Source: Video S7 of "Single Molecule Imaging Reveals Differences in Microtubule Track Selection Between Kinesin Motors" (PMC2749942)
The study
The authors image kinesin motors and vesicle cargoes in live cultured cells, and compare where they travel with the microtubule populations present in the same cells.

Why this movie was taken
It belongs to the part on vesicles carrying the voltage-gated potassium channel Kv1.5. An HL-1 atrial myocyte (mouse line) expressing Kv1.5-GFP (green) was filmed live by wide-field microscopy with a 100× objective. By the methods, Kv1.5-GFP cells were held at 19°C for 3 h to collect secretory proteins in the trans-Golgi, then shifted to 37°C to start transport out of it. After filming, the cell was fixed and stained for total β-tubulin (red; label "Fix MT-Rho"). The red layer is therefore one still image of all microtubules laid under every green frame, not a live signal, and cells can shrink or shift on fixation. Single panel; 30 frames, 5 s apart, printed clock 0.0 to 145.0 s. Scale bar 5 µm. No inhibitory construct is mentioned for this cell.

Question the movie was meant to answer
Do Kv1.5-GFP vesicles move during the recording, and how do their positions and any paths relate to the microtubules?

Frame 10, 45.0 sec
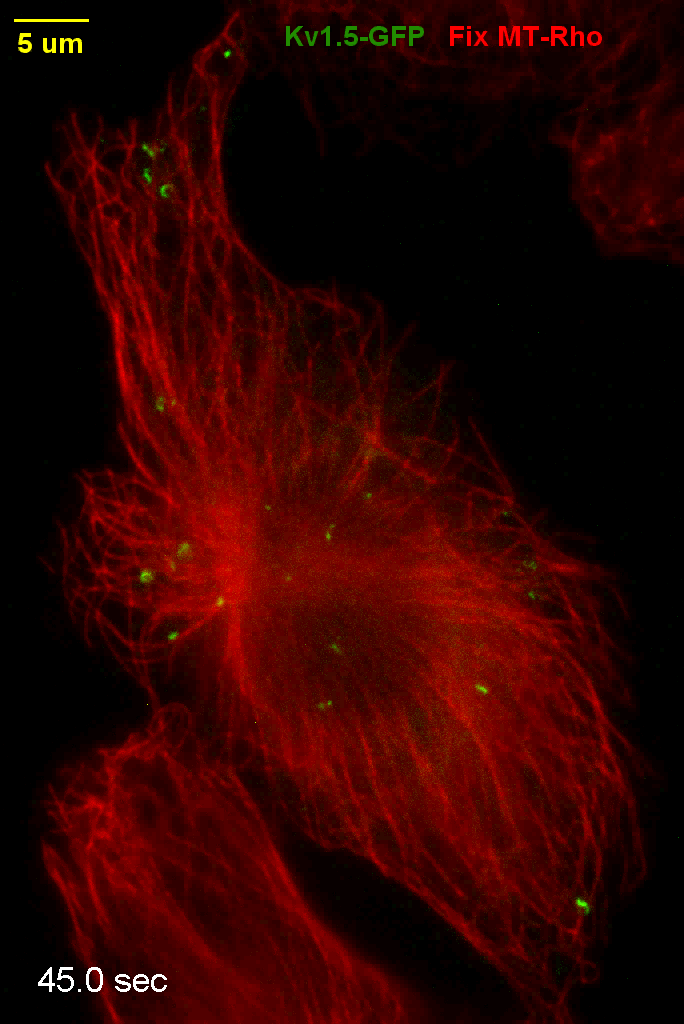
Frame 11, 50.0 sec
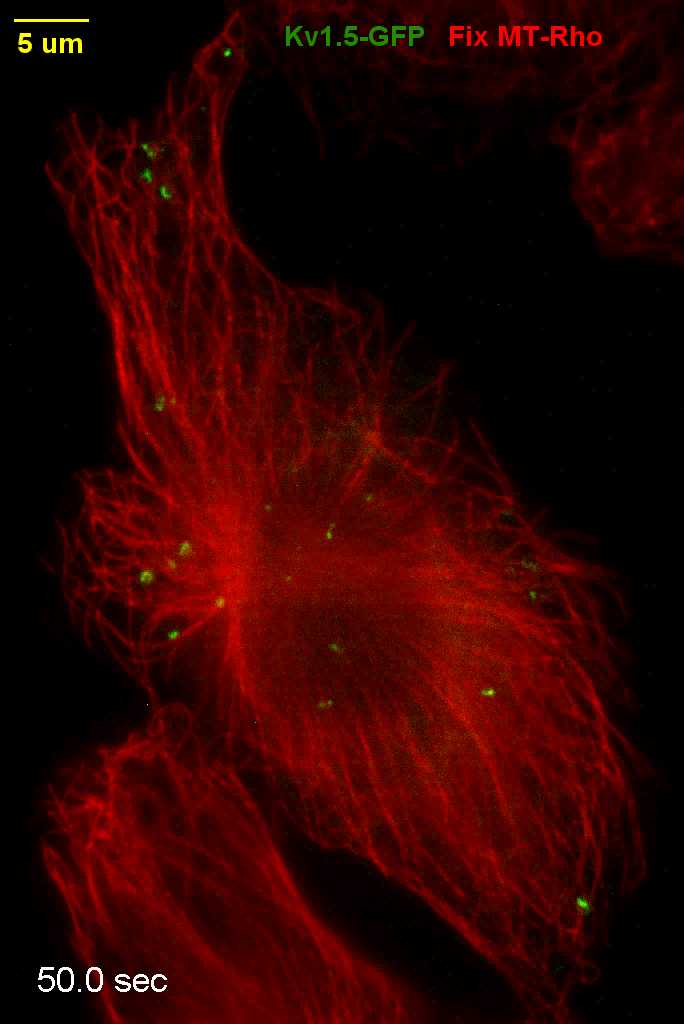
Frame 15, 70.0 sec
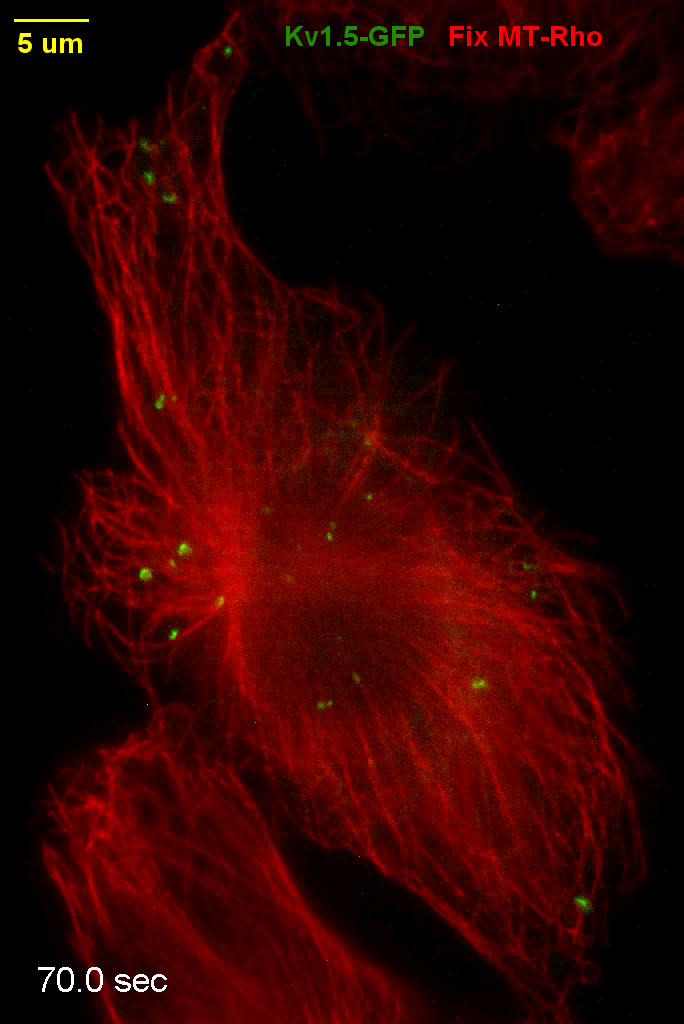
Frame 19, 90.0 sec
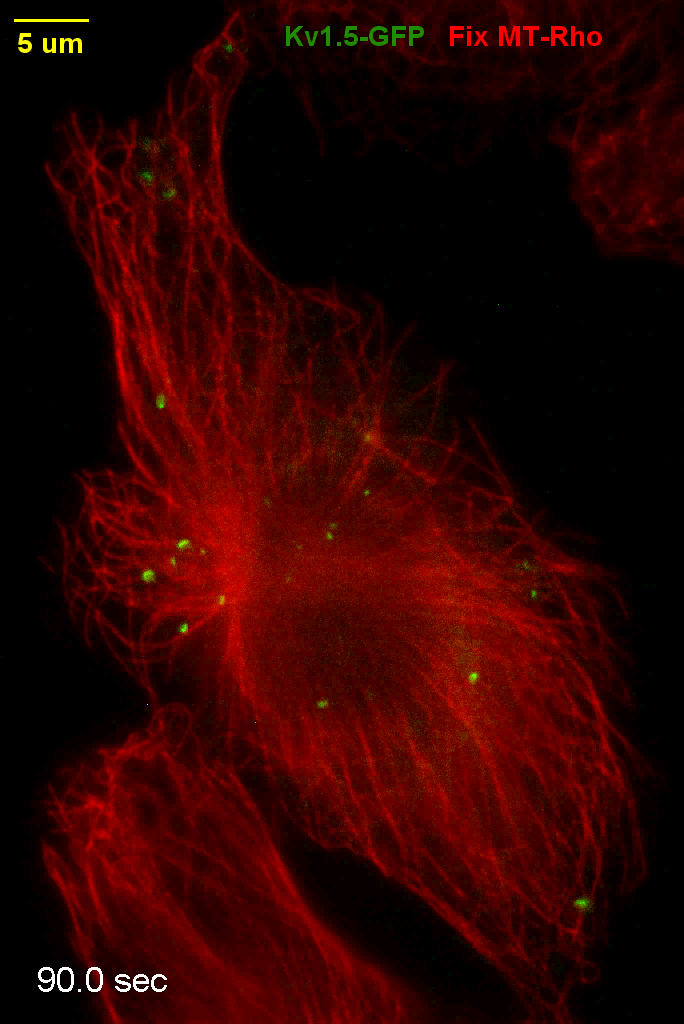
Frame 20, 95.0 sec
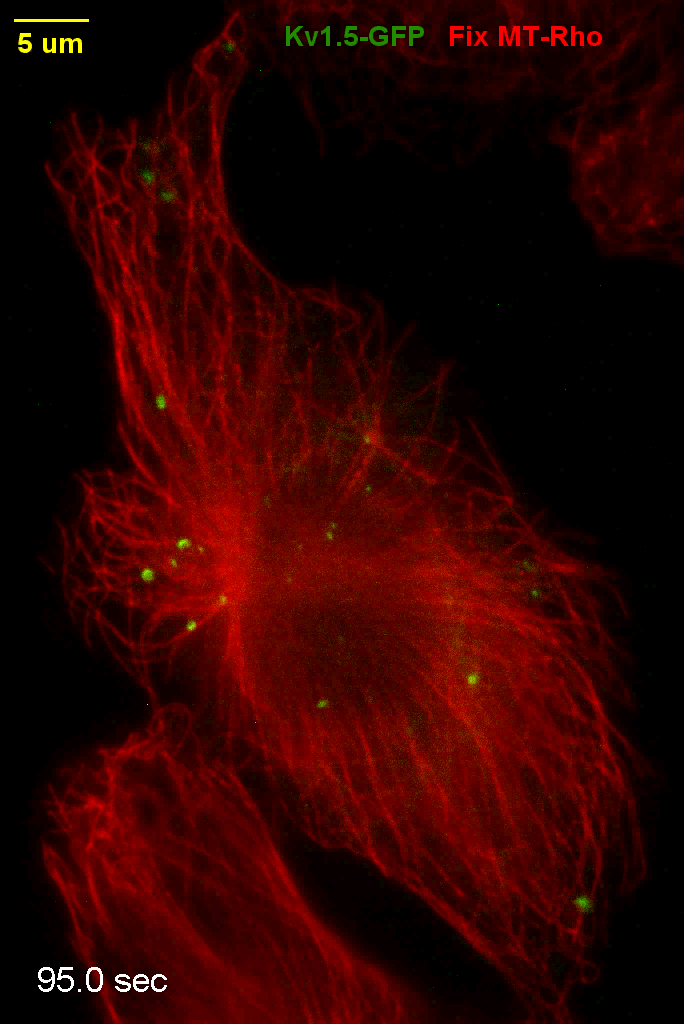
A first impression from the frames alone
The departing central carrier may leave a Kv1.5 remnant at its parking site. Seen: the carrier stays almost still until about 55 s, looks elongated at about 30 and 55-60 s, then tightens into a spot and runs outward to about 75 s. In several later frames (about 75-80, 95, 105 and 120-145 s) a faint spot lies within roughly half a micron of the vacated site, and a second faint spot lies a little farther out near the end. Inference: the long-parked object may be a tethered compartment that a motor stretches and severs, with one piece leaving and a residue staying. That would make the run a fission event rather than movement of a whole vesicle. Known: motors can pull tubules from membranes that later break. Weak point: the remnant is near noise, and focus changes in this period could reveal an unrelated deeper carrier.

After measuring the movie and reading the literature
Faint spot beside carrier predates its run
When one potassium-channel carrier in a heart-muscle cell moves away, a real faint spot stays behind, but that spot was already visible beside it about 30 seconds earlier, so this single event does not show the carrier being torn in two as it leaves.

What this movie cannot settle comes first: whether the faint spot was once part of the carrier. That needs z-stacks, photoconversion or raw data, and my search for a hidden spot in the first six frames gave conflicting answers. Everything here is one event in one cell.

The first reader saw a faint Kv1.5 spot where a carrier over the microtubule-poor centre of the cell had been parked, and proposed that a motor stretched and severed it. The spot is real. It exceeds all controls in 17 of 17 frames after departure, and the average is over four times the brightest of 200 controls. It outlasts codec refreshes and drifts with another faint spot.

The timing counts against severing during the run. The spot is already there in 7 of 7 frames from 30 to 60 s, well above controls placed around the carrier. The carrier moves out only from about 60 s, at about 0.2 µm/s. The first reader named a spot present before 55 s as a refutation; that test is met. The gap is less clean than I first wrote: it is near background in 3 of 7 frames, blur overlap explains most of the rest, and at 50 s a 2 SD excess could be a bridge. The carrier does lengthen at 30 s and 55-60 s. So a dim tether breaking late is not excluded, and I give it about 12%.

Where the spot came from is inference. Another vesicle, at first hidden under the carrier, is my choice (about 50%): a similar dim spot nearby persists all movie, and the spot keeps its brightness when the carrier leaves. Against this, so close a neighbour is only about 5% likely by chance (estimate), and the carrier is about a fifth dimmer once the spot appears, which would suit division by 30 s (about 33%). Overlapping vesicles predict the same total. The outer spot brightens late and may be an object coming into focus.

Controls are thin. One VSVG carrier in Video S6 left about 2% of its signal, hardly above its surroundings. The other long run here showed nothing, but would barely have revealed such a spot.

Figure 7F shows this cell, with a trace matching this run; I found no residue or splitting in the passages read or in Figures 6, S1, S6 and S7. Motor-linked fission of endosomes is known. What is left is a sound small observation with an untested cause.

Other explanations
1. Division at or before about 30 s, run later (about 33%). For: closeness, elongation at 30 s, carrier dimming. Against: A cannot be shown absent in frames 1-6; two overlapping vesicles predict the same flux sum; focus varies.
2. The first reader's model, stretching and severing at 55-60 s (about 12%). For: elongation at 55-60 s, a 2 SD valley excess at 50 s, and a dim tether would be invisible. Against: A is resolved from 30 s in 7 of 7 frames, meeting the reader's own refutation test; the valley is near background at 35, 40 and 60 s.
3. A carrier coming into focus after departure (about 3% for A): A predates departure. For B it is the likeliest cause, untested.
4. Noise, codec ghost or camera defect (about 2%): contradicted by 24 of 24 frames above controls, keyframe survival and drift.

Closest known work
Nearest opened: PMC4071412 (passages), a review: early endosomes under opposing motors pause and elongate, and abrupt motility changes are linked to fission. Same kind of idea; different organelle and no parked Kv1.5 carrier. It cites Soppina et al. 2009, not opened.
PMC2749942 (source, passages and figures opened): same cell and run, no residue described.
PMC4021352 (opened, only abstract passage returned): motor tension supports endosome fission; studies ER-to-Golgi carriers.
PMC5665954 (passages): RAB6 carriers leave the Golgi by fission at hotspots; the site here is not shown to be Golgi.
PMC7710357 (passages): discusses kinesin-1 pulling tubules before fission.
PMC9845747 (passages): review, tubule fission.
Left as new: one Kv1.5 carrier in one cell with a dim spot that predates and outlasts its departure. No report of this was found (searches 16, 17, 19, 20, 26, 28).

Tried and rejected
Codec ghost: rejected by keyframe survival and drift. Noise: rejected by 200 field controls and ring controls. Residue revealed only by later defocus: rejected, A is seen from 30 s. A clear gap throughout 30-60 s: my first statement, withdrawn; it holds in 3 of 7 frames. Flux conservation as proof of fission: not discriminating. Hidden-spot fit: inconclusive. Right-hand carrier as negative control: underpowered. Whole-cell spot count: unusable, threshold in noise and overlay text included.

